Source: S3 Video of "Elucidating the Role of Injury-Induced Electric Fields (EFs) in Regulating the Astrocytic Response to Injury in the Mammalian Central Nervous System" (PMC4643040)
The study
The authors expose purified rat cortical astrocytes (from postnatal day 2 cortex) to constant direct-current electric fields of 0, 4, 40 or 400 mV/mm, and examine the cells' behaviour and form. The strengths were chosen to match those reported in intact mammalian tissue (4), injured mammalian tissue (40) and regenerating non-mammalian tissue (400), with 0 as control.

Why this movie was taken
It is the 40 mV/mm example of a set of four, one per strength. Cells sit on fibronectin-coated glass in a field chamber. Imaging is label-free differential interference contrast (grey, no fluorescent marker), 20x objective, single panel, one image every 3 min. The printed clock (hours:minutes) runs from -00:30 to 12:00; the field is switched on at 00:00, so the first 30 min are baseline. The minus sign at top centre marks the cathode and the plus sign at bottom centre the anode, so the field runs vertically. Scale bar (bottom right) 20 µm.

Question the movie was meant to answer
Does the behaviour of the astrocytes differ before and after the field is switched on, and if so, how and when?

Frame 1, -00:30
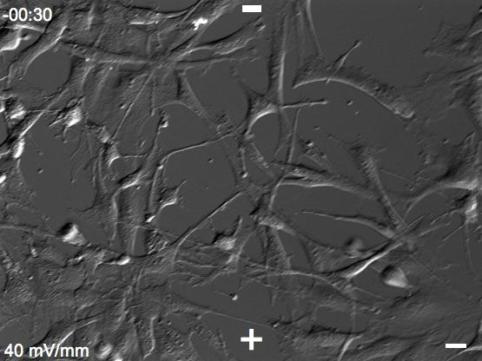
Cortical astrocytes have attached to fibronectin-coated glass and formed an incomplete, interlinked network, with thin, spread cell bodies and long processes bridging patches of bare substrate. In such cultures, integrins grip fibronectin, actin polymerisation pushes lamellae and process tips outward, and actomyosin pulls against these anchors; microtubules and GFAP filaments typically support the longer processes. The smooth concave edges between attachment points fit cells under that tension.

The experiment asks whether a steady extracellular voltage gradient biases this machinery. In other cell types, such fields polarise the membrane unevenly and redistribute charged surface proteins, which can steer signalling through PI3K and Rho GTPases. At 40 mV/mm, the injury-level strength, a 20 µm-long cell would have only about 0.8 mV across it along the cathode–anode axis, so any response may be slow or subtle.

For now the field is off. Processes point in many directions and cross one another, with no common alignment to the future field axis, and the open gaps leave room to migrate or extend. A few compact, strongly refracting bodies stand above the flat cells; they could be rounding for division, weakly attached, dying or contaminating glia. One frame cannot show motility, so the next 30 minutes must supply that baseline.

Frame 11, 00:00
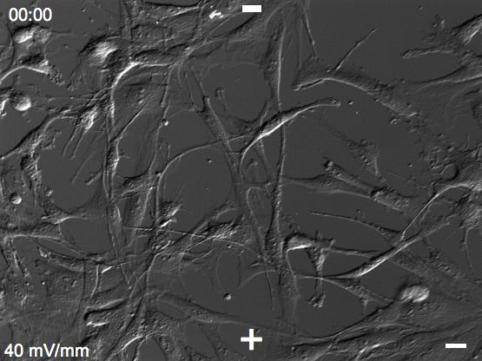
Even without a field, the astrocytes are rapidly remodelling their network. A long process right of centre disappears within the first six to nine minutes, fitting adhesion loss and actomyosin recoil. The curved central cell straightens into a slim spindle while keeping its long process, as expected if contractile tension redistributes between surviving anchors. Small compact cells at the left also extend fine processes onto bare substrate, probably by local actin assembly.

The whole network is also creeping. Small marks on the bare glass stay put, yet the cells shift on average about 4 µm/h toward the anode and 7 µm/h across the field, so a directional bias exists before any current flows, perhaps from tension in an unevenly filled network. The refractile cell at lower right moves furthest, about 25 µm obliquely toward the anode, and looks flatter by 00:00, suggesting respreading, though a focus shift may exaggerate this. No daughter pair is evident.

The left-hand cells draw into taut cords mostly in the last few minutes, when the whole field changes more than in any other baseline step. An unrecorded pause or handling at field connection is therefore likely. Later alignment or drift must exceed this restless, already biased baseline.

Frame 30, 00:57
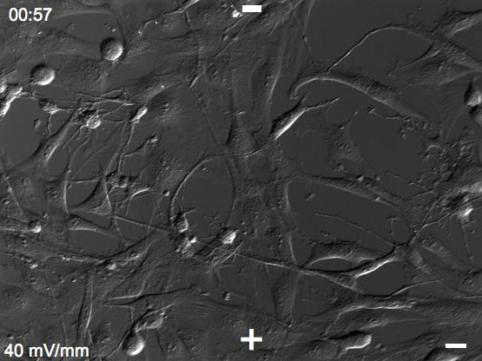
Mitosis now stands out from the general remodelling. The refractile cell at the left edge becomes a pair of lobes by 00:18, which then flatten, fitting cytokinesis and daughter respreading. Near the cathode, two flat cells round up in sequence, tapering by 00:48 and nearly spherical at 00:57. This suggests mitotic entry, when Cdk1 activity typically loosens focal adhesions and cortical myosin and osmotic pressure round the cell; DIC cannot show chromosomes, so detachment remains possible. A rounded right-edge cell also becomes two-lobed by 00:45.

Meanwhile, broad lamellae spread into gaps in the central and anode-side network, probably through Rac/Arp2/3-driven actin assembly. The left-hand cords thin and shorten as small cell bodies gather at their junctions.

The field has not imposed a new direction. Several processes along its axis disappear or merge into flat sheets, and the network keeps creeping over the fixed substrate marks at its pre-field pace, about 4 µm/h toward the anode and 6 µm/h across the field. The early mitoses probably reflect a cycle already under way, since preparation for M phase takes hours.

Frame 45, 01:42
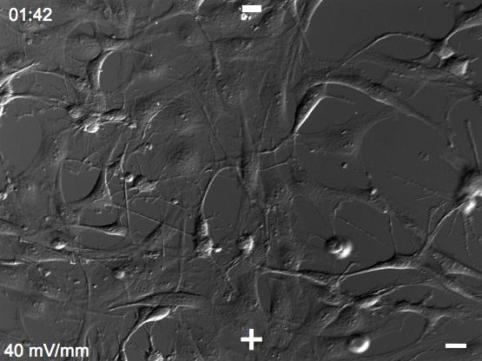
Cell division now dominates. Both cathode-side cells complete mitosis, which rules out the detachment I left open: one is two-lobed by 01:06, while the other stays spherical until at least 01:12 and cleaves by 01:18. Cells on the anode side at lower left and lower right, and probably one at upper right, also become pairs by 01:36. An actomyosin ring probably drives each cleavage. Most daughters flatten within 10–20 min, presumably as integrin adhesions and actin protrusion recover. Two more cells remain rounded at lower right at 01:42.

The pairs separate both along and across the field, so it imposes no obvious division axis. These cells were probably already in G2 when it was switched on. The field might have hastened entry into M phase, but synchrony or changed culture conditions could also explain the cluster.

Interphase cells keep remodelling: the central oval gap narrows as its left border advances. The slow collective creep, anodeward and across the field, continues at close to its pre-field rate, and no common alignment appears.

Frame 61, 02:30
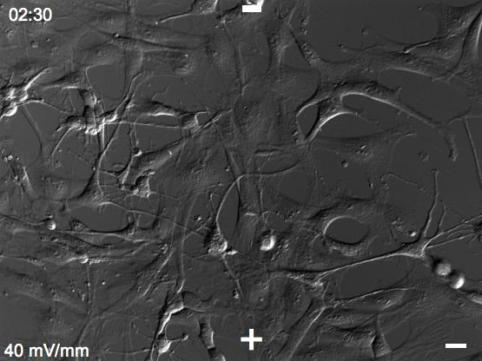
Division reaches its densest burst so far. Both cells left rounded at 01:42 cleave, the anode-side one by 01:48 and the other by about 01:57. The second cell's daughters flatten by 02:15–02:21 around an oval patch of bare substrate, probably as renewed adhesions support lamellar spreading.

Four more cells then divide almost together. On the left, a flat cell gathers into a sphere by 02:06 and is two-lobed at 02:12, its pair lying across the field. By 02:15 a small cell in the left cluster forms lobes along the field, probably also a division, while a cell toward the anode at lower left and another at the anode-side edge are two-lobed. A lower-right cell follows by 02:30. M-phase entry therefore continues two hours after switch-on, although these cells could still have been in G2 then. Their pairs lie along, across or oblique to the field.

As the left-hand cell rounds and its daughters respread, neighbouring sheet margins withdraw and expose substrate crossed by fine processes, probably through adhesion turnover under actomyosin tension. The nearer daughter becomes a spindle lying mostly across the field, but one local case does not establish perpendicular alignment.

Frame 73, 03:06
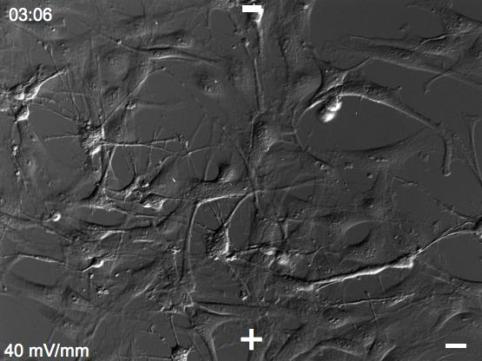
Astrocytes are still entering mitosis three hours after switch-on. Beside the large arched cell at upper right, a crescent-shaped cell pulls in its process by 02:48, is nearly spherical by 03:00 and two-lobed by 03:06. Its retraction leaves one wide open gap, and its daughters lie roughly along the field. A rounded central cell also becomes two-lobed by 02:36, and the lower-right pair respreads by 02:42.

The branched cell at lower right divides too. It loses its cathode-side processes, rounds up by 02:48 while thin strands still tether it, and is two-lobed across the field at 02:57. The daughters separate by 03:00 along the mother's old processes and stretch into one taut cord by 03:06. In other cells, retraction fibres guide daughters back into the mother's footprint (PMC7614879), which fits here. Division axes therefore stay scattered and seem to follow earlier cell shape.

On the left, the transverse daughter spindle withdraws toward the nearby cluster and an oblique flat cell retracts, leaving fine branched processes, perhaps partly retraction fibres, across bare substrate. No alignment emerges, while the network's creep continues, about 7 µm/h anodeward and faster across the field.

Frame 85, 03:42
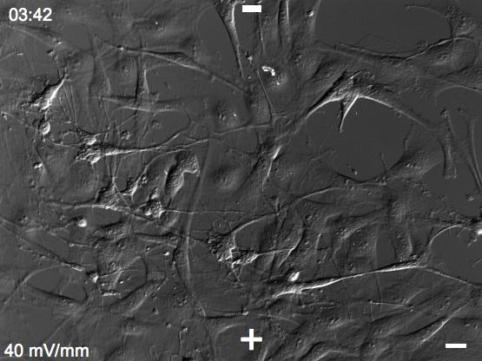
The astrocytes are still cycling through mitosis. Left of centre, a cell with a long bent process draws it in and bulges by 03:12, is spherical at 03:18, oval at 03:24 and two-lobed by 03:30. The daughters are already flattening at 03:42, so adhesion returns within about 12 min of cleavage. The pair lies oblique to the field, nearer its axis, still within the earlier scatter. Cells entering now were probably in late S or G2 at switch-on, so a field effect on cycle entry is still not required.

The upper-right daughters respread against the arched cell, one drawing out a tapered tip into the gap. That tip points toward the anode, but the open substrate lies there too, so space or contact could explain it. The lower-right daughters remain strung along the mother's former process as a taut cord.

Near the cathode, a bundle of bright granules is carried about 65 µm anodeward, by advance of the cell bearing it or by transport along its process. Overall the network's anodeward creep reaches about 9 µm/h, faster than before the field. On the left, the star-shaped cell thickens its rightward process across the field, and cells remain randomly oriented.

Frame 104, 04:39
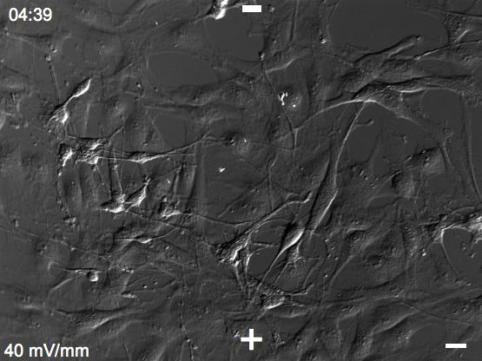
The network is being rebuilt by bridging and further division. An astrocyte near the centre-right extends a long process obliquely toward the cathode from about 04:12, crosses the former gap and meets the arched cell by about 04:30, while flat lamellae fill much of the remaining space. Actin-driven spreading, with microtubules probably stabilising the process, would explain this; open substrate offers a cue as plausible as the field.

On the left, a cell with a long process bulges at 04:15, is round by 04:18 and two-lobed by 04:21–04:30, nearer the field axis; its daughters flatten by 04:39 while both stay tied to their neighbours. A cell at the cathode edge withdraws its process, rounds by 04:12 and looks lobed by 04:30, although the border cuts it.

The lower-right cord thins and disappears between 04:00 and 04:12, probably parting the last strand between the two daughters, and the anode-side body broadens and flattens as it respreads. On the left, the transverse arm becomes a spindle swelling separated from the cluster by a thin link, suggesting a cell body shifting along its process. Cells beside the arched astrocyte still stretch across the field, so one cathode-directed process does not establish alignment.

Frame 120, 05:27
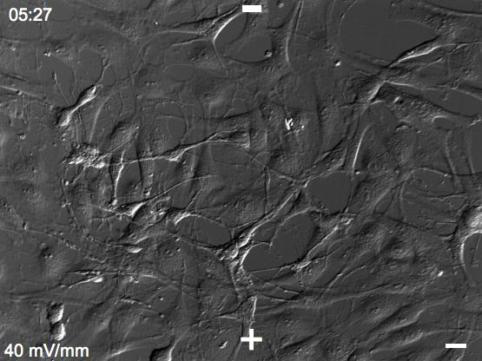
Two adjacent astrocytes near centre-right enter mitosis almost together. The cathode-directed process withdraws between 04:39 and 04:48 as its cell rounds or tapers beside a second rounding cell; both appear lobed by 05:00–05:03, fitting two divisions, though overlap blurs the lobes. By 05:12 the progeny are flattening, and one sends a process back toward the cathode along nearly the same path. In other cells, retraction fibres and leftover adhesions guide such respreading (PMC7614879), so this regrowth may reflect positional memory rather than the field. The bridge of the last note was therefore transient.

At lower left, another cell is round by 04:54 and two-lobed by 05:12; the pair turns from oblique to field-parallel by 05:18, but earlier pairs took other axes. At the cathode edge, two lobes are clear by 04:48 and two daughters respread along the gap's rim from 05:00, which settles that rounding as a division.

On the left, the swelling moves about 30 µm away from the cluster along its process, across the field, supporting cell-body translocation. Mitosis continues past five hours without common alignment, while the network as a whole keeps creeping about 5 µm/h anodeward.

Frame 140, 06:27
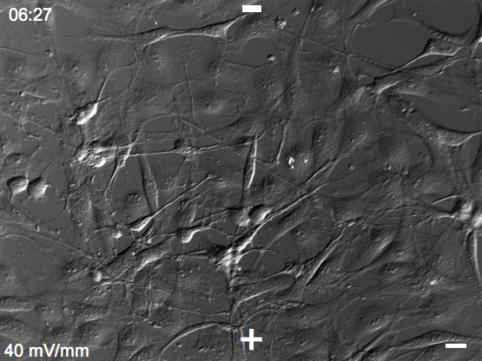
Five divisions fall within this hour. Near the anode a cell rounds by 05:33 and is two-lobed, obliquely, at 05:45. Cells at the left edge, near the centre and on the upper right are then rounded by 06:06–06:09 and two-lobed by 06:15–06:21. The upper-right daughters are flattening by 06:27, while the other two pairs remain compact. A right-edge cell also shows two refractile lobes from 06:24, probably a fifth division, though the border partly hides it.

The three simultaneous pairs lie roughly across the field at 06:27, the left one having turned there from an oblique angle. Earlier pairs were scattered, so this could be chance or set by neighbours and adhesions. These cells were probably in S phase at switch-on, so a field effect on cycle progress is possible but not required.

Lamellae close or narrow several central gaps, probably through actin-driven spreading as cell coverage increases. The swelling on the left-hand transverse process stops its marked advance, while a nearby cell draws into a field-parallel spindle. Alignment stays mixed, but motion does not: the network creeps about 6 µm/h anodeward with less sideways drift than before, and the granule-bearing cell near the centre advances about 40 µm anodeward.

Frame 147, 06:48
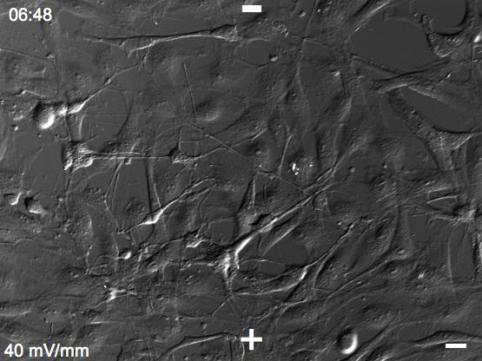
Two more astrocytes round up, probably entering mitosis. On the left, a flat cell beside the small cluster draws into a tall, field-parallel band by 06:36, then collapses between 06:42 and 06:45 into a sphere against the neighbouring spindle. That sequence fits gradual cortical contraction followed by sudden loss of the last adhesion. Near the anode, another cell thickens from 06:33 and is round by 06:45. Neither has cleaved, so detachment is not excluded.

The left and central pairs from 06:27 lose height and begin respreading, and the left pair tilts again. Their transverse alignment therefore depended partly on when it was viewed, which weakens it as a field signal. The right-edge lobes also flatten, supporting division there.

At upper right, a tapered cell withdraws its bridge and becomes a broad, concave-edged body, while the upright central spindle thins and shortens. Adhesion release under actomyosin tension would explain both. Individual cells move different ways and share no alignment, but the average motion over the substrate remains anodeward, about 7 µm/h.

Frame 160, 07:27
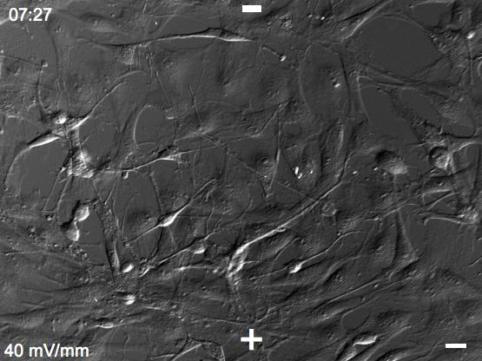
The astrocytes continue to divide, and both cells left rounded at 06:48 now resolve. The anode-side one is two-lobed by 06:54 and is stretching into low, oblique forms by 07:06, ruling out detachment. The one beside the left cluster becomes lobed by about 07:00, probably by cleavage, though its neighbour overlaps it. From there a tapered cell, probably a daughter, sends a process along the rim of bare substrate, first across the field, then curving toward the anode, so the open edge may guide it.

Further toward the anode, a flat cell thickens by 07:06, is spherical at 07:15 and two-lobed by 07:27. It leaves beaded remnants, probably retraction fibres, and its daughters lie nearly along the field, unlike the transverse pairs at 06:27. Division axes therefore remain scattered.

On the right, two more cells bulge by 07:27, possibly entering mitosis. One is the concave-edged body, so its earlier bridge withdrawal may have been premitotic. Shared alignment is still absent, while the network's mean creep stays anodeward at about 8 µm/h, roughly twice its sideways component.

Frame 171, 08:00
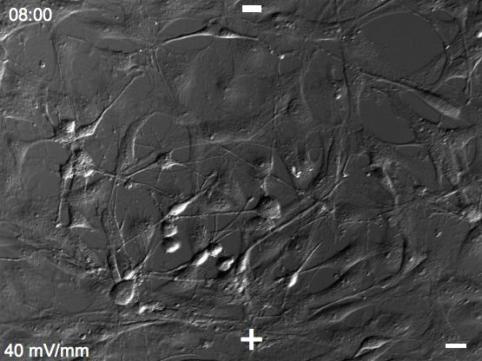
Another cluster of astrocytes divides, and earlier uncertain roundings resolve. On the right, the outer of the two bulging cells splits into two clear lobes at 07:36 and spreads out within minutes; the more central one is spherical by 07:39, two-lobed at 07:45 and flattening by 07:54.

Left of centre, a flat cell under the bright spindle gathers into a teardrop by 07:42, rounds up at 07:48 and is two-lobed by 08:00. An anode-side neighbour, rounded at 07:48, becomes an oblique pair by 07:54. Two more cells, near the centre and at lower left, are rounded at 08:00 without cleavage. Nearby cells dividing within minutes may be sisters or share local cues, but coincidence is possible at this division rate.

The left pair from 07:27 respreads, one daughter flattening into a concave-edged triangle as it probably re-forms adhesions.

Three recent pairs (left, right and centre-left) lie near the field axis, but the 06:27 trio lay across it and this interval includes an oblique one, so an orienting effect remains unsupported. Interphase cells share no alignment, only the slow anodeward creep, about 6 µm/h.

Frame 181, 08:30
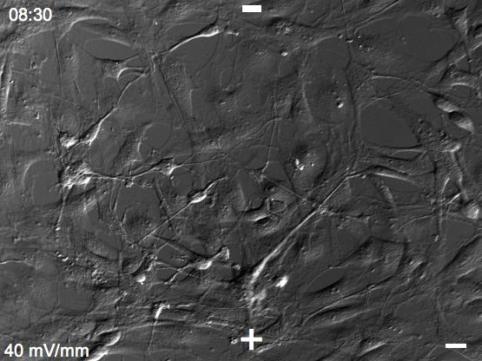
The astrocytes move quickly from rounding through cleavage to respreading, and the central cell left open at 08:00 now resolves. It is two-lobed across the field at 08:09 and already flattening by 08:15. The lower-left rounded cell becomes irregular and lobed at 08:09 before spreading, probably also a division, though overlap hides the furrow. At upper right, a tapered cell withdraws and becomes oval by 08:06, is spherical by 08:15 and two-lobed by 08:21. Its pair lies oblique, nearer the transverse axis at first, and begins flattening by 08:30. A cell at the lower-left border also gathers by 08:21 and looks split near 08:27, but the image edge cuts it.

The left-of-centre pair from 08:00, near the field axis, sinks into thin lamellae by 08:21, while its oblique neighbours draw out into tapered cells linked by processes, presumably as integrin adhesions re-form. Division axes thus remain scattered. A long process at centre-right extends obliquely toward the cathode side, but others nearby run transversely, so alignment is still absent. The network meanwhile keeps creeping about 8 µm/h anodeward.

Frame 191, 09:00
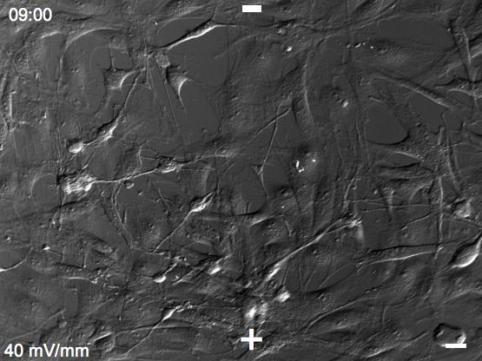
Another astrocyte passes from flat to divided within about 15 min, now at upper left. Its body gathers into a field-parallel band by 08:36–08:39, is spherical by 08:45 and two-lobed by 08:51, leaving a wide gap. By 09:00 the daughter farther into the gap has flattened into a concave-edged triangle, as renewed adhesions under tension would produce. The lobes look unequal and lie oblique to the field, nearer its axis, still within the earlier scatter. A cell in the lower-right corner rounds up by 08:51 and begins to elongate across the field by 09:00, and one at the right edge thickens into a teardrop; both may be in mitosis, but neither has clearly cleaved.

The long centre-right process of the last note was transient as a cathode-directed structure: by 08:45 its far end has shifted anodeward and it has swung toward the transverse axis, probably through adhesion release and actomyosin recoil. Upper-right daughters flatten and elongate obliquely. Interphase cells share no alignment, while the whole network continues its anodeward creep at about 7 µm/h.

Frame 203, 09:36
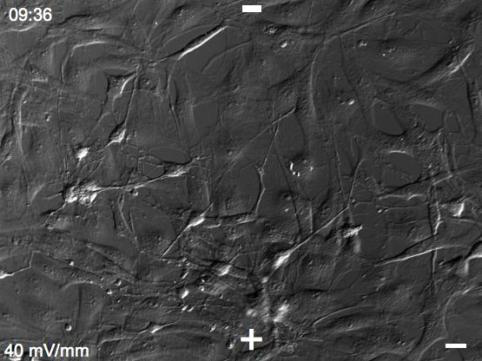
Astrocytes continue to divide, and both cells left open at 09:00 now resolve. The lower-right corner cell is two-lobed across the field at 09:03, then flattens by 09:12. The right-edge teardrop is spherical by 09:12 and two-lobed by 09:18, its lobes oblique to the field, then flattens by 09:36. These axes keep the scatter.

At upper left, the concave-edged daughter loses its relief by about 09:18 and thin lamellae fill much of the gap around it, probably through actin-driven spreading as adhesions re-form. A gap at upper right also narrows.

Near the anode, the long oblique cell gathers cytoplasm into a compact body that shifts along its process toward the cathode, while the spindle left of centre moves about 15 µm anodeward. Several left-hand cells also shift anodeward, in step with the network's mean creep of about 7 µm/h; fixed marks on the glass do not move, so the cells and not the stage are travelling. The cathodeward body shows that local traction can still oppose the general trend.

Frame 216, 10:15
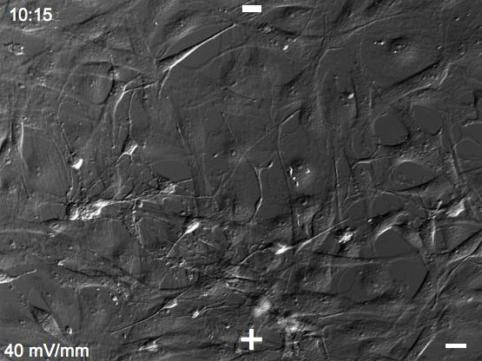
On the right, another astrocyte completes the division cycle. The flat cell loses its long anode-side margin and gathers into a tapered body by 09:54, is nearly spherical by 10:03 and two-lobed by 10:09. By 10:15 its daughters are flattening around a wide gap, presumably as adhesions re-form. The pair lies oblique, nearer the transverse axis, still within the earlier scatter. A flat lower-left cell also draws into a thicker, concave-edged body at 10:15; this could be early mitotic rounding or simple retraction.

Interphase astrocytes keep changing shape. A small compact cell near the anode side stretches by 09:54 into a spindle with long oblique processes, while the upper-left triangular daughter narrows into a curved cord, probably under actomyosin tension.

The left cluster shifts roughly 10 µm anodeward, as the network does on average (about 6 to 7 µm/h over fixed substrate marks). The granule-bearing central cell, which travelled anodeward earlier, now moves much less than it did then, and the compact body near the anode continues cathodeward. Cells therefore differ in how far they follow the common bias, as expected if local anchorage and traction modify it.

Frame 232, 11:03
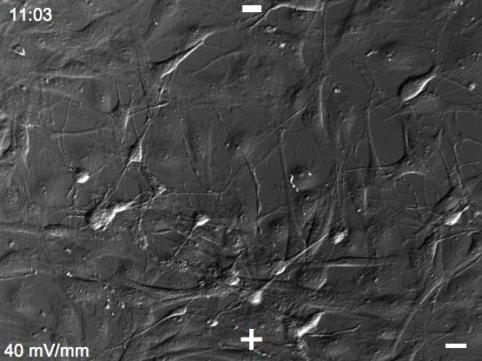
One astrocyte clearly divides in this otherwise remodelling-dominated interval. The lower-left cell gathers further after 10:15, becomes two-lobed at 10:24 and shows two separate rounded daughters at 10:27, oblique but nearer the field axis, trailing beaded strands that are probably retraction fibres. By 10:36 the daughters are flattening, and lamellae fill the gap by 11:03. Its earlier thickening was therefore premitotic. Divisions are nevertheless sparser than before, which could be chance or reflect higher coverage.

On the right, the gap left by the 10:09 division also closes, probably as respreading cells rebuild adhesions. At upper right, a cell gathers into a thick tapered body between 10:54 and 11:03, through contraction or early mitotic rounding.

The left cluster pulls in its trailing end and moves about 20 µm across the field, while a compact neighbour moves about 15 µm anodeward. The body near the anode previously moving cathodeward now appears to reverse along its process. The network as a whole still creeps anodeward, about 5 to 6 µm/h, so these bodies' local paths are superimposed on a common bias.

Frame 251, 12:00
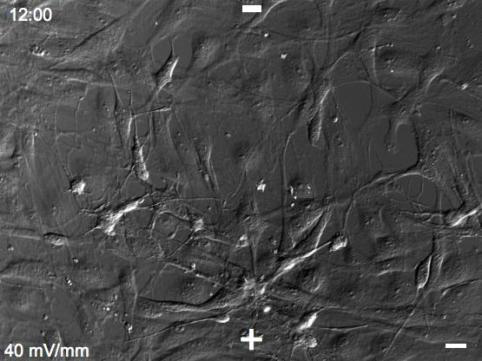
Astrocytes keep dividing to the end. The tapered upper-right cell rounds up by 11:12, is two-lobed by 11:21 and flattens by 11:30, so its gathering was premitotic. Its pair lies oblique. Centre-right, a cell withdraws from a widening gap into a teardrop by 11:30, is spherical at 11:33 and splits into two lobes near the field axis at 11:36, a clear division. By 12:00 thin lamellae re-enter that gap, probably driven by actin assembly.

Near the anode, strands tighten around a common junction, as actomyosin tension would produce. On the left, two small bodies come together into a field-parallel column, while the cluster shifts slightly across the field.

After twelve hours, these astrocytes show sustained division and remodelling without common alignment or division axis. They do show a persistent collective creep, still about 6 µm/h anodeward and about 3 µm/h across the field, measured over stationary substrate marks. A milder anodeward creep was present before switch-on, so the field may have strengthened the bias but cannot be said to have started it. Divisions outnumber those of the baseline, but 30 minutes is too short to fix a rate; only the 0 mV/mm control could attribute either change to the field.

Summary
Astrocytes maintain this network by balancing integrin anchorage and actin-driven spreading against actomyosin pull, probably with microtubules and GFAP filaments supporting long processes. In the 30 min baseline they already remodel quickly: a process vanishes within minutes and cords tighten. At -00:30 wide bare patches separate thin cells; by 03:06, and more so by 12:00, flat lamellae cover most of the substrate, probably through spreading plus added daughters.

Division recurs throughout: about 45 clear or probable cases, in every direction relative to the field. Flat cells gather, round up, cleave and usually begin flattening within 10–20 min, presumably by dissolving and rebuilding adhesions. About 16 fall before 03:00, 8 in the next three hours, 15 from 06:00 to 09:00 and 6 after. Each rounding cell opens a gap, which neighbours or daughters commonly refill.

The cells also travel. Marks on the glass stay fixed, while the network creeps on average about 6 µm/h toward the anode and 6 µm/h across the field, with compact bodies moving their own ways on top. Bridges form (04:30) and withdraw (04:48).

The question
Partly answered. No lasting alignment appears: a measure of texture direction shows no trend from before the field to 12:00, whereas in the 400 mV/mm movie the same measure turns steadily across the field. Average speed does not rise either (about 22 µm/h before, 19 after).

Anodeward creep is the main candidate response. It is about 4 µm/h before the field and in the first hour, then mostly 5–9 µm/h, while the sideways part falls from 7–12 to about 3–5 after 05:27. The 0 and 4 mV/mm movies show no anodeward bias, and at 400 mV/mm it appears only after switch-on (about 0 to 7 µm/h). That pattern suggests a field effect, but here the bias preceded the field, so 40 mV/mm may only have strengthened it.

Divisions are frequent after 00:57, with no clear cleavage in the baseline; at the later mean rate only about two would be expected in 30 min, so zero means little. The 0 mV/mm movie shows only about five candidates, but that culture is already nearly confluent, so it is not a matched control. The jump at 00:00 looks like a pause at field connection.

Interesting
1. The network moves anodeward before and during the field. An existing bias, such as tension from a denser region outside the view, may add to a weak galvanotactic response. Confidence is high for the movement, low for its cause. Reversing the field in mid-recording would separate them.

2. Daughters follow their mother's old processes: the 02:57 pair stretched along them, and a process withdrawn before mitosis regrew by 05:12. In other cells retraction fibres preserve interphase shape (PMC7614879), so earlier shape rather than the field may set division axes here. Confidence is moderate. Labelled paxillin or active β1-integrin, with laser cutting of the fibres, would test it.

3. Compact, refractile bodies travel along processes above the flat sheet, for example about 30 µm across the field by 05:27, and one near the anode apparently reverses by 11:03. They may be oligodendrocyte precursors or another glial type. Confidence is moderate for movement, low for identity. Staining the tracked cells for GFAP, NG2/Olig2 and Iba1 would identify them; blebbistatin would test whether myosin drives the movement.

Apparent bursts of neighbouring divisions (05:00, 06:18, 08:00) are little more common than chance: six pairs within 80 µm and 12 min, against about three with shuffled times, which is not conclusive.

